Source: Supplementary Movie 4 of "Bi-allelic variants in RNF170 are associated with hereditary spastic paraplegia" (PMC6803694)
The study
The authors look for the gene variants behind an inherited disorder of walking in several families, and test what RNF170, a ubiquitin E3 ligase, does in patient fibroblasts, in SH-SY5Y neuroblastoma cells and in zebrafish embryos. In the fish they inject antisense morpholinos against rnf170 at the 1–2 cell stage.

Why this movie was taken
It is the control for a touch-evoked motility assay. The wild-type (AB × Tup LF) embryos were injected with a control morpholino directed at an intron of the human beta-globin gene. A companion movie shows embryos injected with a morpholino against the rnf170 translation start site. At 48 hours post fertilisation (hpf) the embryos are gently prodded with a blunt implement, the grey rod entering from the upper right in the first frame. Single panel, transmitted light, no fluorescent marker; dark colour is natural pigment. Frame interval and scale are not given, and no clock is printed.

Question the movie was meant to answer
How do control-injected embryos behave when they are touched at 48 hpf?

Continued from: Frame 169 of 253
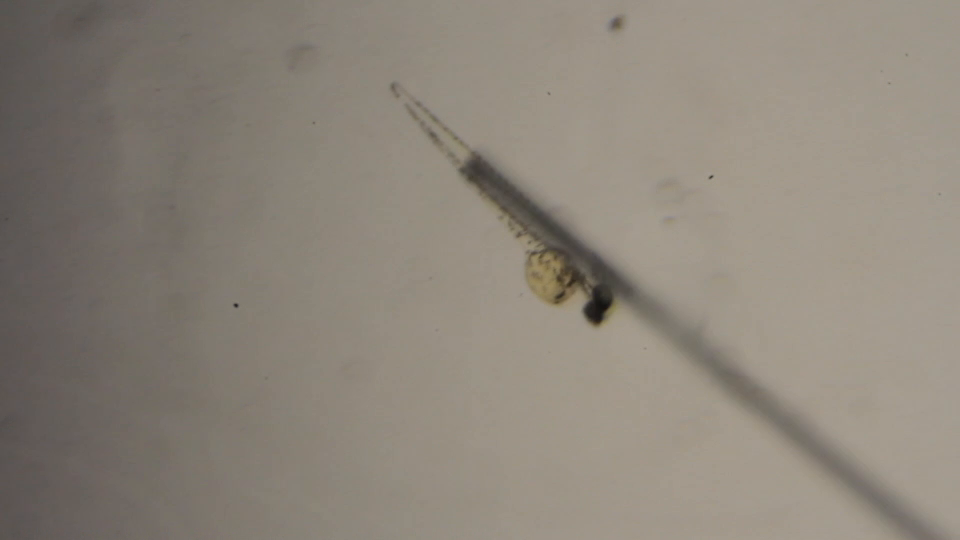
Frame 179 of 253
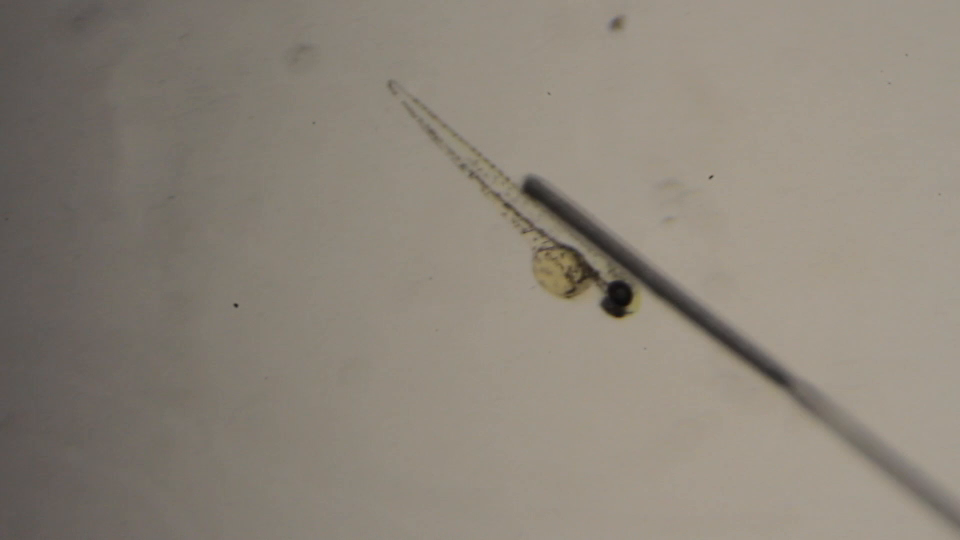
The embryo's escape circuit still triggers no flight, although the rod sweeps across its head and yolk to the belly side by frame 174, then back over the body to lie along its back. The tail tip hardly moves throughout, while the head and yolk shift early on, mostly toward the back and only slightly headward, by a few per cent of a body length. That is opposite to the rod's first sweep, so the rod did not simply drag the fish along, and these passes were probably mostly just above the skin. The rod is fairly sharp, so any gap may be small, but neither its moving shadow nor the water it stirs evokes visible swimming.

The nearer eye looks round again. With the tail tip fixed, this probably means that the body pivoted a little and rolled back to lie flat, perhaps in water moved by the rod, not that it swam. A weak left-right bend toward the viewer that has now relaxed would look similar. The silence therefore adds little evidence of low responsiveness; trigeminal and Rohon-Beard neurons may simply not have been pressed.

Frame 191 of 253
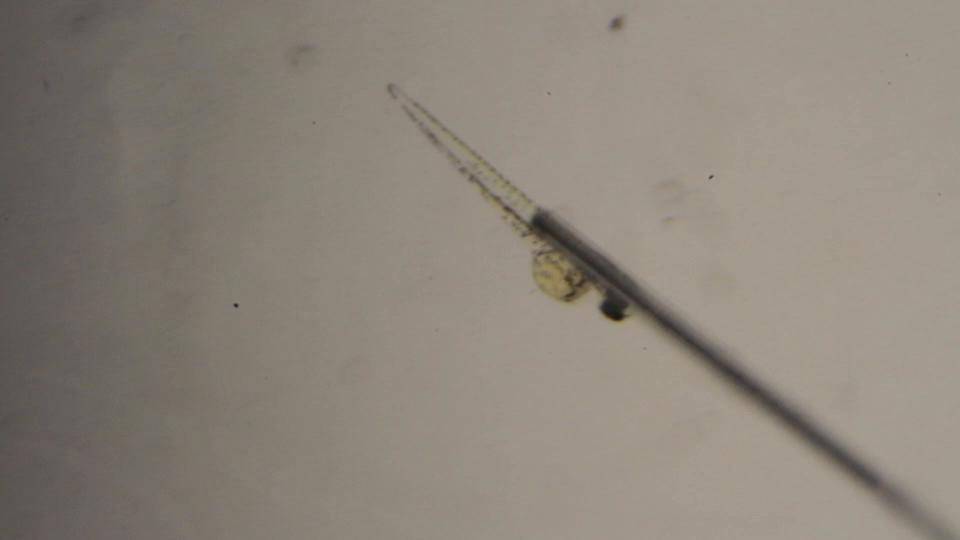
The embryo's escape circuit stays at rest while the rod slides off its back and then returns over it. Around frames 183–185 the rod clears the back, exposing the trunk and head: both are straight and sharp, with no sign of the hidden bend I allowed for when the rod covered them. A twitch that relaxed beforehand could still be missed.

At that point the rod is at its sharpest, so it probably lies near the fish's depth but just beside it. Its closeness alone therefore evokes no visible swimming, and trigeminal and Rohon-Beard neurons probably still need real skin contact.

By frame 191 the rod covers the back of the head, part of the nearer eye and the front of the trunk, yet the head, yolk and tail have barely shifted. The rod has blurred again, so it may be moving or passing above the skin. Contact remains unproven, and this silence says little about whether the fish responds less readily.

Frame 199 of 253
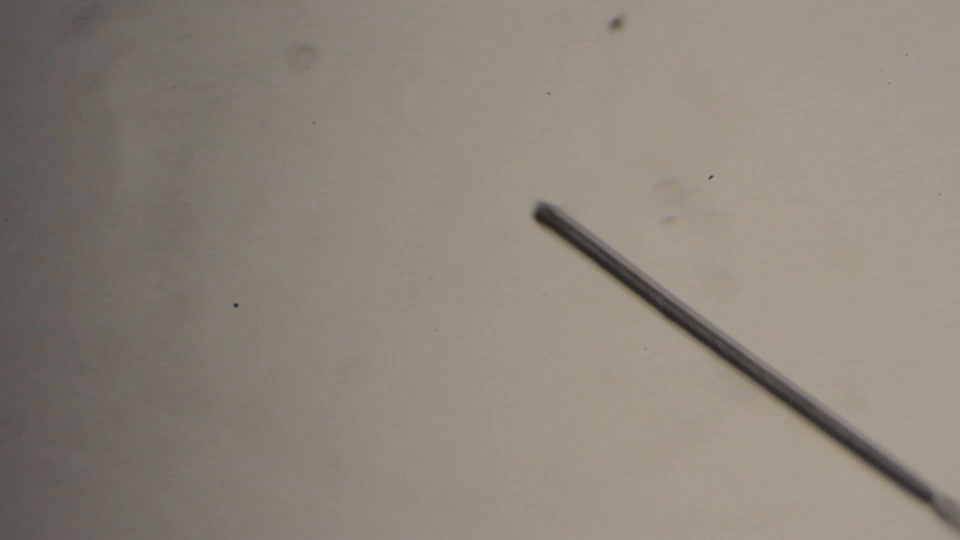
The embryo's escape circuit finally fires, so its long silence was not an inability to respond. While the rod lies across its head and yolk from frame 192, the straight fish slides slightly headward, the tail tip included, which suggests that the rod now touches it. By frame 196 the rod jumps back over the trunk and back of the head, about 5% of a body length in one frame. At frame 197 the resting outline fades and a second, angled image of the body appears on the belly side, so the turn begins within that single exposure. At frame 198 only wavy tail traces remain near the field's edge, and by frame 199 the fish is gone. The rod tip barely moves during the departure, so the fish's own muscle must have driven it.

The angled image fits a strong first bend that swings the head well away from its resting heading and from the rod, though its exact shape is lost in the blur; the parallel curves then fit a tail beating left and right. The rod's quick shift and firm contact probably brought Rohon-Beard or trigeminal neurons to threshold; which set fired is unclear because the rod covered both regions. My earlier suggestions of habituation or a weaker responder now look less likely than insufficient stimulation.

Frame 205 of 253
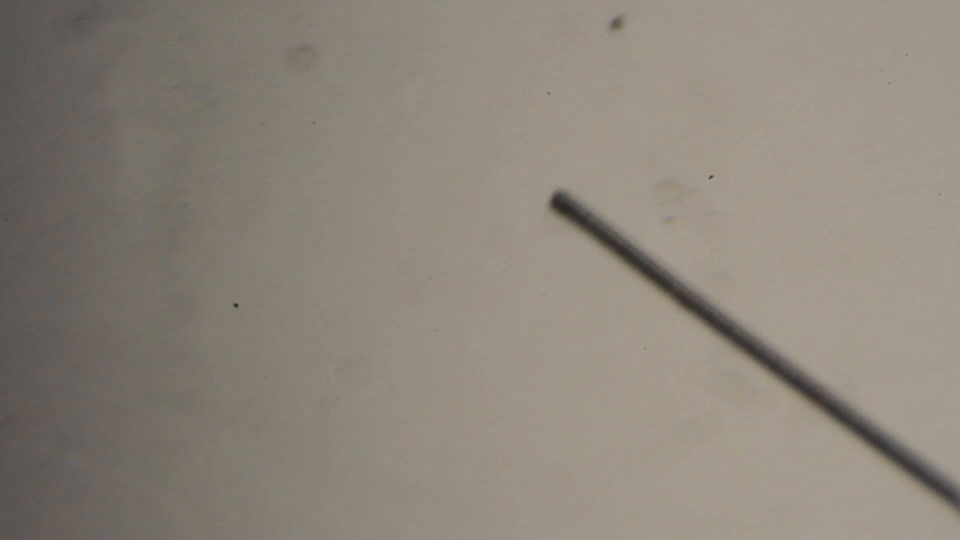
The escaped embryo does not return, so no new behaviour can be read. Over six frames the rod stays almost still and then begins to shift and blur in empty water, probably lifting away because there is nothing left to prod.

The absence shows that the flight was more than a single twitch: the spinal circuit and trunk muscle carried the fish far enough to clear the field, and it did not loop back during this interval. This repeats the outcome of the earlier trial, so once the circuit fires, even in the embryo that was slowest to respond, the output looks full-sized. That again fits a threshold problem at the skin better than weak muscle. Whether the fish has now stopped, as embryos of this age usually do after a short bout in other work, cannot be seen, so swim duration and total distance remain unknown.

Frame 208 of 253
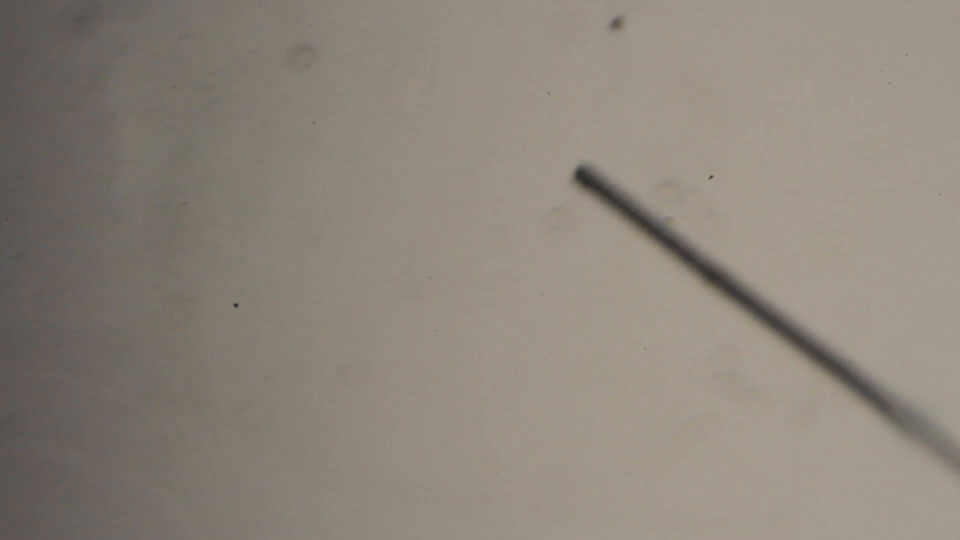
The escaped embryo stays out of view, so its nervous system and muscle cannot be read over these three frames. The rod only draws back slightly through empty water and blurs, which supports the idea that it is being lifted away, and no touch neuron in view is being tested.

The continued absence adds little beyond the earlier point that the flight cleared the field without looping back. A fish that has stopped just outside and one still swimming would look the same, so it says nothing new about how long the spinal circuit kept the trunk muscle beating.

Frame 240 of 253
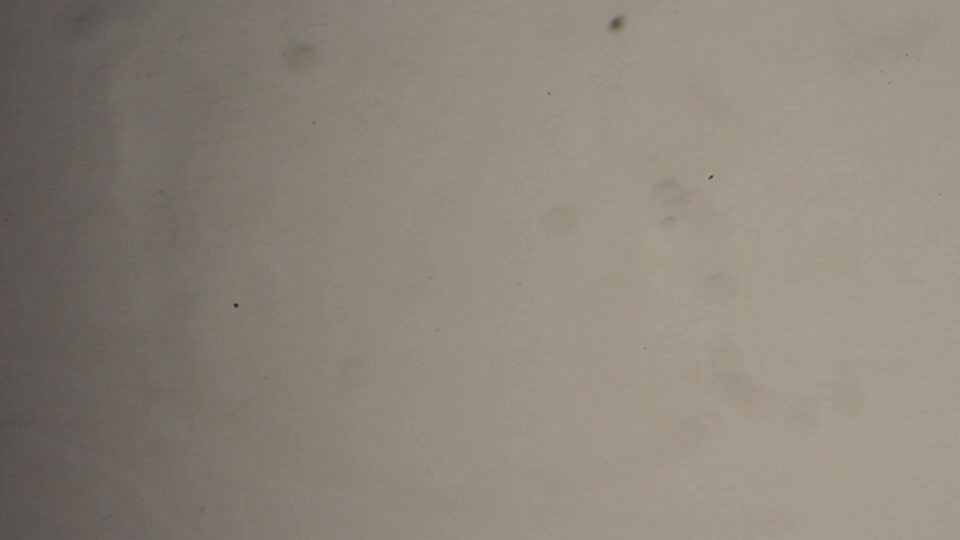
The escaped embryo still does not swim back, about 40 frames after its flight, so its circuit and muscle remain unseen. The rod blurs further and is gone by frame 220, confirming that it was being lifted away. The field then stays empty, and fixed specks on the dish keep their places, so the fish's absence is not due to the dish or view being moved.

With the rod gone, nothing would be expected to set off another bout. The fish has probably settled outside the view, as embryos of this age usually do in other work, but one still swimming there would look the same.

The control baseline therefore rests on the escapes already seen: four prodded flights, from at least three fish because the second trial may reuse one of the first five, all cleared the field, sometimes only after several ineffective passes. That supports a working path from skin to muscle, but without a time scale or the end of any bout, it gives no swimming speed or duration.

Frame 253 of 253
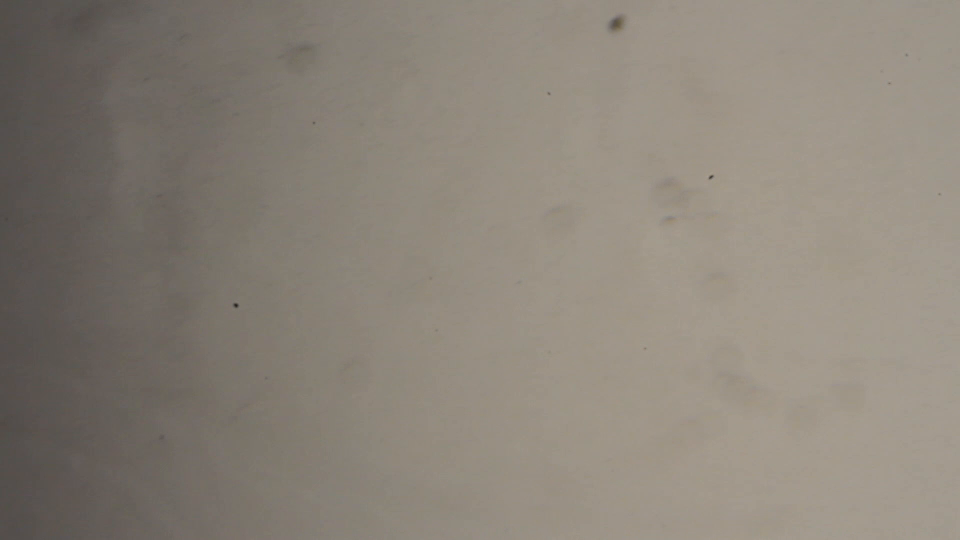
The control embryos remain out of view to the end of the movie, so no further circuit or muscle activity can be read. A few faint specks drift slowly and steadily through the otherwise empty field. They are far too small to be embryos and probably show a weak residual current. The clearest one moves only about 2% of an embryo's length per frame, gentle compared with the flights that cleared the field within a few frames.

The baseline is therefore that prodded controls eventually respond with vigorous swimming, which needs working skin sensation, spinal circuitry and trunk muscle. The hindbrain may well take part, but in other work on younger fish the touch-evoked turn survives its removal (PMC4904276), so these flights do not test it by themselves. The silent passes also matter for the rnf170 knockdown: a missed response there would point to a defect only if skin contact were firm and comparable. This movie alone cannot say what RNF170 does.

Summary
In zebrafish embryos at 48 hpf, touch is known from other work to excite trigeminal or Rohon-Beard neurons, which recruit spinal and hindbrain circuits; the trunk muscle then bends the body and beats it left and right. Here five straight-bodied, pigmented embryos rest at frame 1. The first is nudged at frame 18, after the rod meets its trunk, and is gone by frame 20. The second stays still under the rod until frame 67, then bursts away at frame 68; neighbours the rod had not reached also move, and one embryo remains by frame 73 after a decaying glide. That fish ignores a pass at frame 107, then swims off over frames 122–124. After a probable cut at frame 140, a single embryo is pushed over about frames 150–153 without fleeing, stays in place through repeated passes, and escapes over frames 197–198. No embryo returns before frame 253. The visible outcome of each pass is either little or no movement of its own or a full flight, probably gated by how strongly the skin is stimulated.

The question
Control-injected embryos rest quietly and, when prodded effectively, swim vigorously out of the field within a few frames. Four prodded escapes, from at least three fish, show this: frames 18–20, from frame 68, frames 122–124, and frames 197–198. The movie answers the qualitative question clearly, because the rod moves far less than the fish during these flights and the fish's own muscle must power them. The first and last flights also turn away from the rod's side. It answers only partly how reliably, how fast and how long they swim: many passes (frames 107, 140–191) evoke no flight, contact is often unproven, the first bends are smeared within single exposures, and there is no time scale. It says nothing alone about RNF170.

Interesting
First, the push at frames 150–153 turns the body but evokes no flight, although its tip moves at least as fast sideways as the rod does just before the escapes. Sideways speed is therefore not what decides; pressure into the skin, which a freely pivoting body avoids, may be. I am moderately unsure, since habituation could contribute; a force-controlled probe on free and on held embryos, with calcium imaging of Rohon-Beard neurons, would test it.

Second, embryos the rod never reached move when the second one flees (frames 68–73), and a swimmer lies across the head of the upper embryo as that fish is displaced the same way. Collision is likely for that fish; for the others touch or wake remains open. High-speed video of spaced and crowded embryos would separate these.

Third, the rod's closeness, shadow and withdrawal (frames 160–191) evoke no visible swimming, so touch may dominate escape at this age. This fits other work in which the visual system is considered mature at about 72 hpf (PMC10822043) and only some lateral-line hair cells are present at 2 days (PMC3855788). Confidence is low to moderate, because small twitches could be missed. Calibrated looming, water-jet and touch stimuli from 48 hpf to 5 days would show when each sense gains control.

